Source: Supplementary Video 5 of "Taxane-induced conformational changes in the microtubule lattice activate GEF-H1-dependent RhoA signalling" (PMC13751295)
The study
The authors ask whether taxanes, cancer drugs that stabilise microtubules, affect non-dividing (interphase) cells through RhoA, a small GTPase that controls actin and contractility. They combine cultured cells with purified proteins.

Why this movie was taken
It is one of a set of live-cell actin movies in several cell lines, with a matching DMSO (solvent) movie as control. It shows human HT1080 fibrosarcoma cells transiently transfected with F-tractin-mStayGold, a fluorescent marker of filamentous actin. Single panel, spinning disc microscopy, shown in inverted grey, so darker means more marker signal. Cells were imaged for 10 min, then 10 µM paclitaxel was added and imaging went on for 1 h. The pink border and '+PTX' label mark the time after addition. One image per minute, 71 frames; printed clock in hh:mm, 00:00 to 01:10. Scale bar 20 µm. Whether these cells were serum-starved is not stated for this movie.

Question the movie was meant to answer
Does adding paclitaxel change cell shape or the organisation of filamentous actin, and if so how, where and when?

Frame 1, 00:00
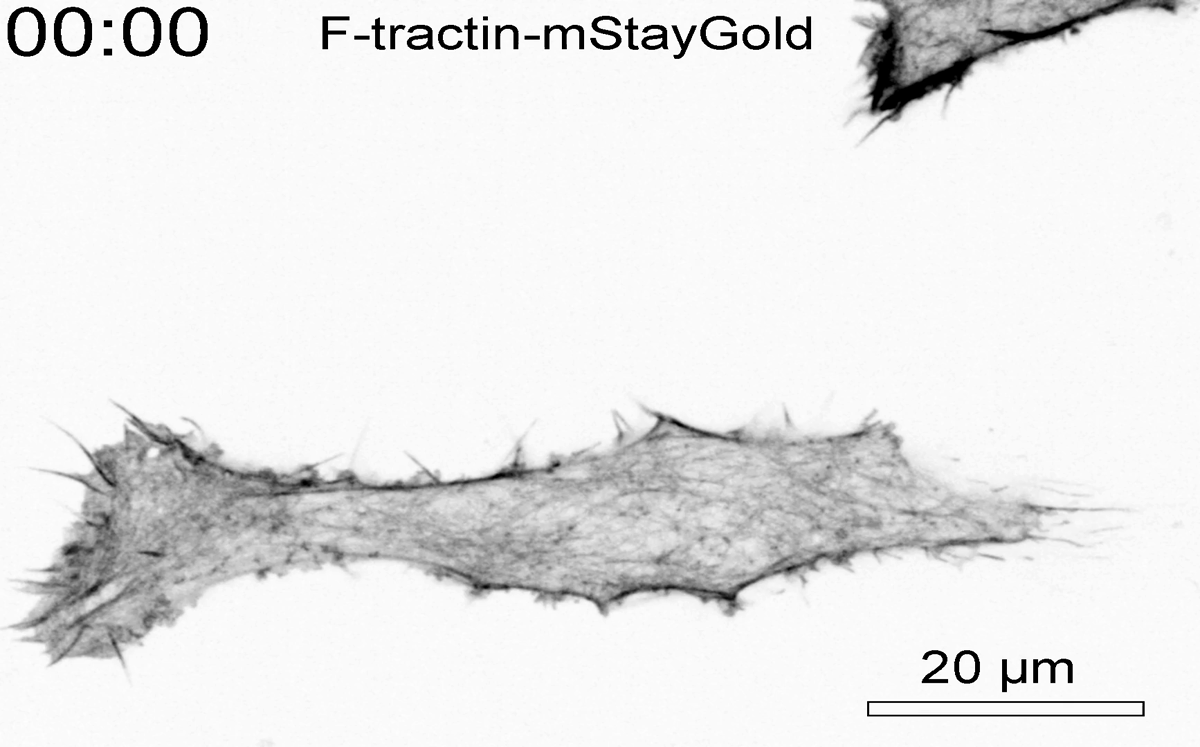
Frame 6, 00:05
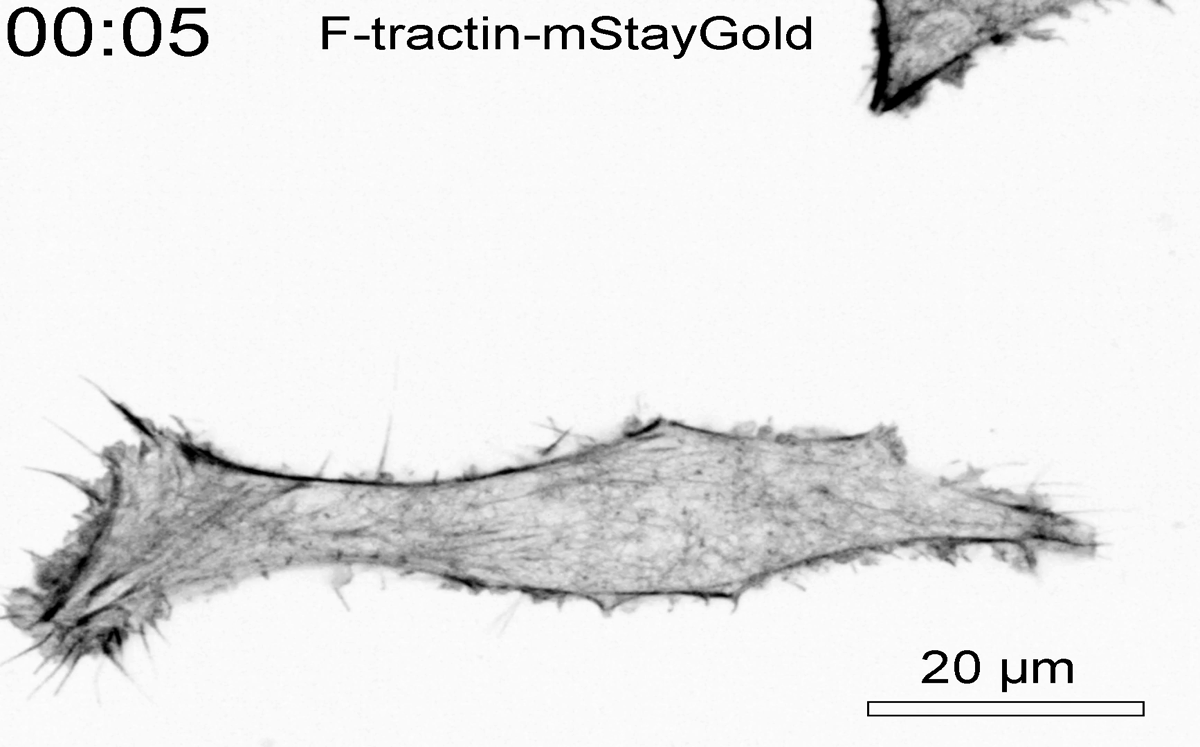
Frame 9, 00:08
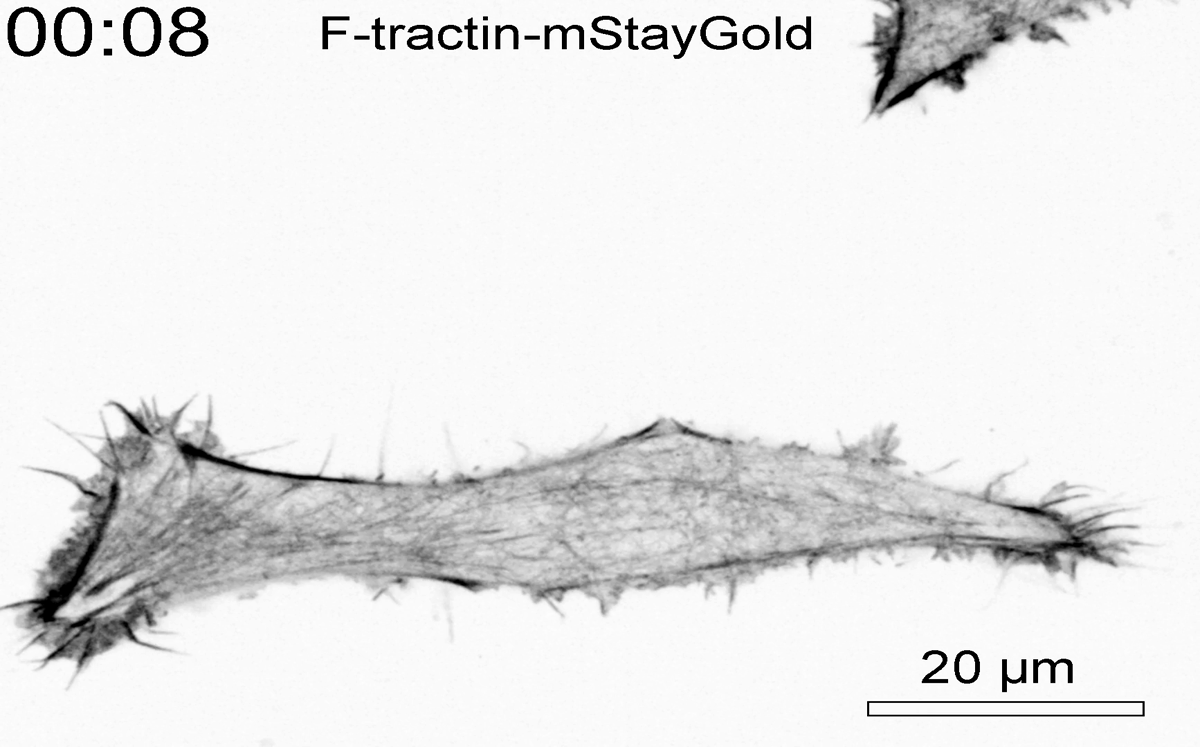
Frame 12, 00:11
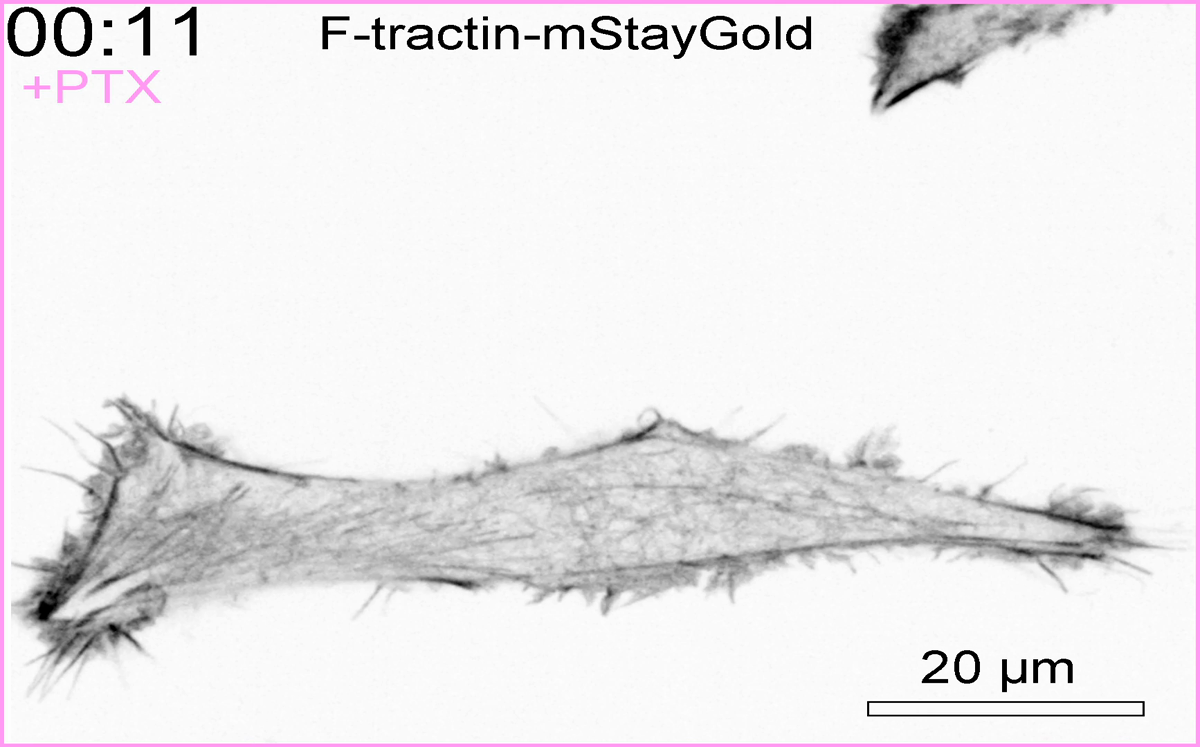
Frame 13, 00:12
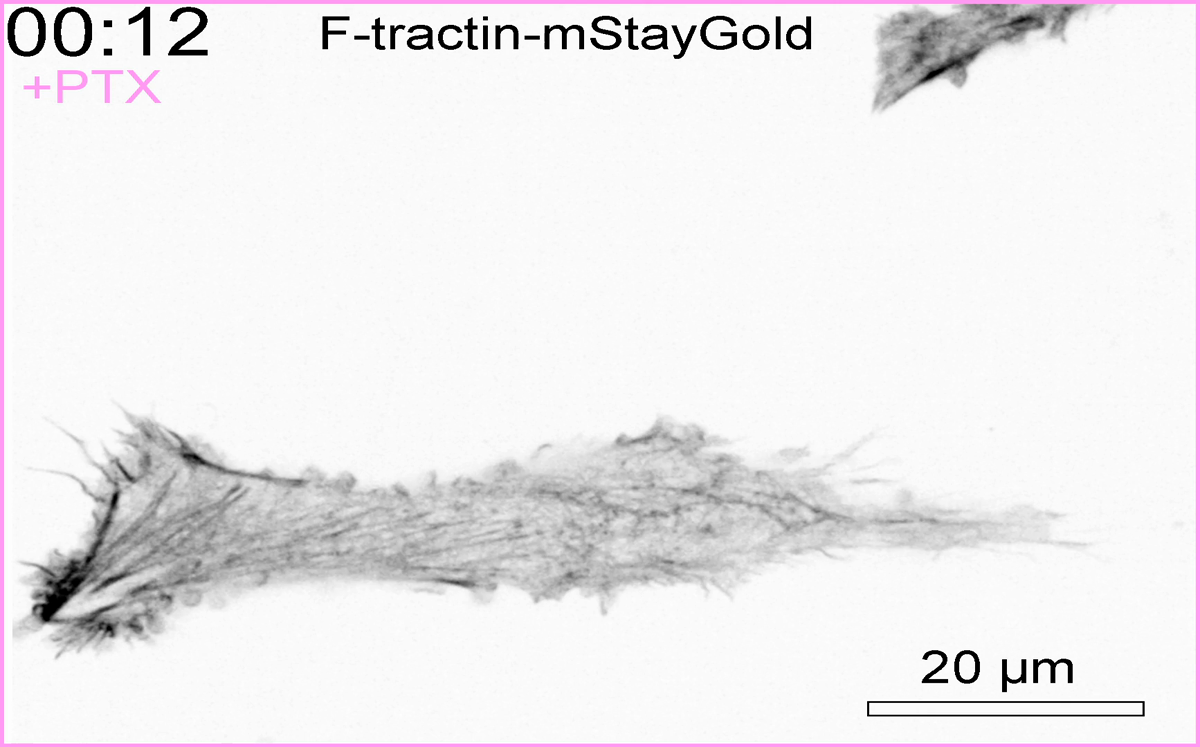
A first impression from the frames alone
After near-total collapse the cell rebuilds a whole set of former corners, including some it had given up before the drug. Seen: at 00:00 this half is outlined by two pointed corners on one flank and two on the other, joined by inward-curving cables. The distal corner of the first flank and the two corners of the second fade or are drawn in by 00:08-00:10, before paclitaxel. All four areas lose the cell body at 00:12-00:16. By about 00:39-00:42, and again at 01:02, corners stand at closely matching positions, by eye within about 1-2 µm. The notes recorded matching positions but not that abandoned pre-drug sites are included. Known: retraction fibres can keep integrin contacts and guide re-spreading after mitosis. Inference: the memory probably lies in the substrate or in left-behind adhesive material, and outlasts both local release and a drug-induced contraction by about 30 min. Fixed matrix patches would explain it equally well.

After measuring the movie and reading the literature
Collapsed cancer cell re-forms two old corners
After paclitaxel makes one half of a cancer cell collapse, that half spreads back and two corners it had fully vacated re-form within about half a micrometre of where they stood just before the drug, probably because something left on the glass holds the place.

The causal part of this finding is untested: the movie has only an F-actin marker and no fibre was cut. What can be measured is position, and it rests chiefly on two corners in one cell.

Before paclitaxel, the right half of this HT1080 cell carries four pointed corners. Within about three minutes the body leaves most of it; overlap with the old outline falls to 0.14 by frame 28, then climbs to 0.83 by frame 41 as a lamellipodium spreads back. All four named corners then stand within about half a micrometre of their late pre-drug places. Drift is at most 0.15 um.

Two parts of the first reading fail. Only two of the four corners were vacated: one proximal corner persists and the other keeps a visible fibre. And neither vacated corner had been given up before the drug. Their cables bowed inward, but small protrusions stood on both spots until the collapse, and the lower one returned nearer its late than its original place.

On the vacated stretch, both strong corners are matched within 0.5 um (p=0.005-0.018). With weaker peaks included the score is 2 of 4, 3 of 4 or 2 of 3, and p ranges from 0.005 to 0.087. The tip stays about 3 um short and the left end rebuilds poorly. This is local return, not recovery of shape.

The likeliest cause is a cue left outside the cell body: retraction fibres, or adhesive traces at their ends. By eye, fibres end at both sites as the body leaves, and lie at or lead to them before the corners re-form. Against live fibres, F-actin at the upper site while empty is no higher than elsewhere on the vacated contour. Pre-existing sticky spots on the glass remain possible.

Elsewhere, one MDA-MB-231 cell brings a tip withdrawn by 12 um back to within about 1 um, but neither of two 1205Lu cells rebuilds its outline. A DMSO-treated HT1080 process re-extends only imprecisely.

The paper says only 'slight respreading'. Re-spreading of an interphase cell over its own retraction fibre, with paxillin joining old integrin, is published, as is footprint memory after mitosis. What is left is a measured example after paclitaxel-induced contraction, of interest because enzyme-rounded interphase cells show slipping adhesions.

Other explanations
1. Cell-laid adhesive or matrix trace without a live fibre (part of the 70-75%): about 20-25%. For: U2 shows no excess F-actin while empty; dots stay behind the retracted edge. Against: fibres seen leading to the sites; F-tractin may miss thin membrane.
2. Fixed sticky spots in the substrate present before the cell: about 20%. For: fits precision and use before and after. Against: nothing specific in the pixels. Not separable here.
3. Internal shape memory: <5%. Against: left end, right tip and both 1205Lu cells do not copy the old shape.
4. Chance or drift: about 5%. Drift is excluded; only two vacated corners, and p reaches 0.087 when weak peaks are included.
5. Recall of sites abandoned before the drug, as claimed: <10%, 0 of 2 sites. Small protrusions occupied both until the drug, and L2 returned nearer its late than its early place.

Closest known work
PMC10920918 (opened), nearest: a migrating interphase cell re-spreads over a beta5-integrin scaffold in its own still-connected retraction fibre, with paxillin recruited by 30 min; likewise after mitosis. Same: interphase, own fibre, old site, about 30 min. Different: no drug or RhoA collapse, no corner positions. Left as new: the measured sub-micrometre return of 2 vacated corners in 1 cell after paclitaxel.
PMC7614879 (opened): retraction fibres keep memory of interphase shape; daughters re-occupy the mother's footprint; high contractility severs fibres. Different: mitosis.
PMC10165398 (opened): adhesions slip in Accutase-rounded interphase HeLa cells, unlike mitotic cells; here 2 sites return precisely.
PMC8257581 (opened): deposited footprints draw MDCK cells back, over longer times.
PMC5477492 (opening only): elastic stress-fibre recovery after optogenetic RhoA.

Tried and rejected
Drift: rejected. 'Abandoned before the drug': rejected, 0 of 2. Whole-outline recovery: rejected; left half, tip and weak peaks do not return. General effect: rejected, 0 of 2 1205Lu cells. DMSO process as a repeat: withdrawn, Jaccard at most 0.43. F-actin excess at U2 while vacated: not found; an earlier reading of 1-3 SD over remote background does not survive comparison with the rest of the contour. Second HT1080 cell: mostly out of field, not scorable. MDA frame 6 is dim and its segmentation failed.

